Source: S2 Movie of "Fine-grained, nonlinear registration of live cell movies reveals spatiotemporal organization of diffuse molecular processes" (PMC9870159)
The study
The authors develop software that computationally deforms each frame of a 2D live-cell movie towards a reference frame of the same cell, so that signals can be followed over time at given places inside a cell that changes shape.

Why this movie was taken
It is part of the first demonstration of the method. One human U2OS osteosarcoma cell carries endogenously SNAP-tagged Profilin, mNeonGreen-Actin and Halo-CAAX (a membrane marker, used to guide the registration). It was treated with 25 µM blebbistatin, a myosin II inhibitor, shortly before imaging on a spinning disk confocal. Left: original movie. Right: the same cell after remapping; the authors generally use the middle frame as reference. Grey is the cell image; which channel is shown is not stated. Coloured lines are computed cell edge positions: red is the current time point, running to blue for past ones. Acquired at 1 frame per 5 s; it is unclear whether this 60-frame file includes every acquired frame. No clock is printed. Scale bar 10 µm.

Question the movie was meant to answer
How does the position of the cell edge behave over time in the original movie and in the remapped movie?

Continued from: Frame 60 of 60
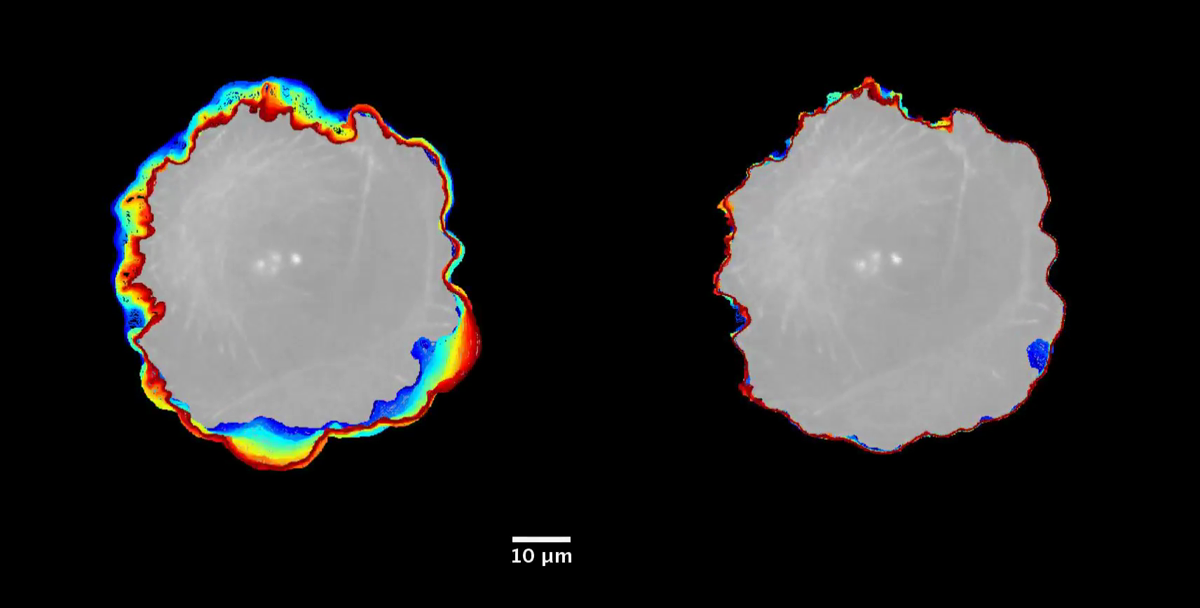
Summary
This U2OS cell turns from a nearly round disc into a one-sided shape by adding area along its lower margin while losing it above and on the left. In such edges, actin polymerisation, supplied by profilin, normally pushes the membrane out, while retrograde flow, tension and myosin II pull back; blebbistatin should weaken the myosin part. The image shown is the mNeonGreen-Actin channel. Successive frames are about 15 s apart, because the companion S7 movie of the same cell, at 5 s per frame, contains three frames for each one here; the movie thus spans nearly 15 min.

Up to frame 6 (about 1.25 min) the upper crest advances in patches. By frame 14 (about 3.25 min) it stalls, the left margin withdraws and the lower margin surges, and the actin-rich rim moves to the advancing side. By frame 30 (about 7.25 min) the bottom lobe has grown and the lower-right notch is filled, while the crest retracts. By frame 46 (about 11.25 min) points holding the upper and left margins give way. By frame 60 (about 14.75 min) only the side of the lower-right lobe still clearly advances. Parts of the lower edge end roughly 8 µm further out, and parts of the crest and left margin 6–8 µm further in than their furthest positions. About 250 µm² is gained and 290 µm² lost, so spread area changes by only about 2%. The centre of the outline shifts about 4 µm toward the lower right.

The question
In the original movie the edge moves widely and locally, so past and current positions fan into broad bands, clearest at frames 30, 46 and 60; the edge typically ranges over about 4 µm. In the remapped movie this falls to about 0.5 µm, because each frame is deformed to one reference shape, matching the real cell near frames 30–31. It fails locally where the margin changes abruptly: the lower-right notch (frame 6), the left-margin pocket, and the upper crest and left projections (frames 46 and 60).

The movie answers the edge question clearly. It only partly tests interior alignment: the central clusters drift about 4 µm toward the upper left by frame 46, almost equally before and after remapping. They are not enriched in the membrane marker that guided the registration, so this could be real movement that it cannot follow.

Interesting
1. A nearly round cell becomes one-sided despite blebbistatin; the authors' S7 caption calls this symmetry breaking. It could be independent of myosin II, perhaps through shared membrane tension or competition for actin, or it could reflect returning myosin II activity, since blue light degrades blebbistatin (PMC4886532). The asymmetry is clear, but its cause is a guess from one cell. Compare untreated cells and a photostable inhibitor such as para-aminoblebbistatin, check phospho-myosin, and measure membrane tension.

2. The actin-rich rim marks the fate of each stretch of edge. It leaves the left margin and crest as they stall or retract, builds along the bottom and lower right as they surge, and fades there as growth slows. The retracting side becomes jagged, with thin spikes that give way in steps, so adhesions may anchor them. I am confident of the rim shift and moderately confident of the adhesions; thin membrane lost to edge detection could mimic some steps. Image paxillin or vinculin with actin, ideally by TIRF.

3. Curved actin bundles inside the right margin swing inward, and by frame 54 one has become a long straight fibre that persists to frame 60. They resemble transverse arcs, which in U2OS cells are contractile, contain myosin II and can form ventral stress fibres (PMC6281606). I am confident they are actin bundles, less so that residual myosin II moves them. Take z-stacks to exclude focus effects, and image myosin II light chain with actin before and after the drug.

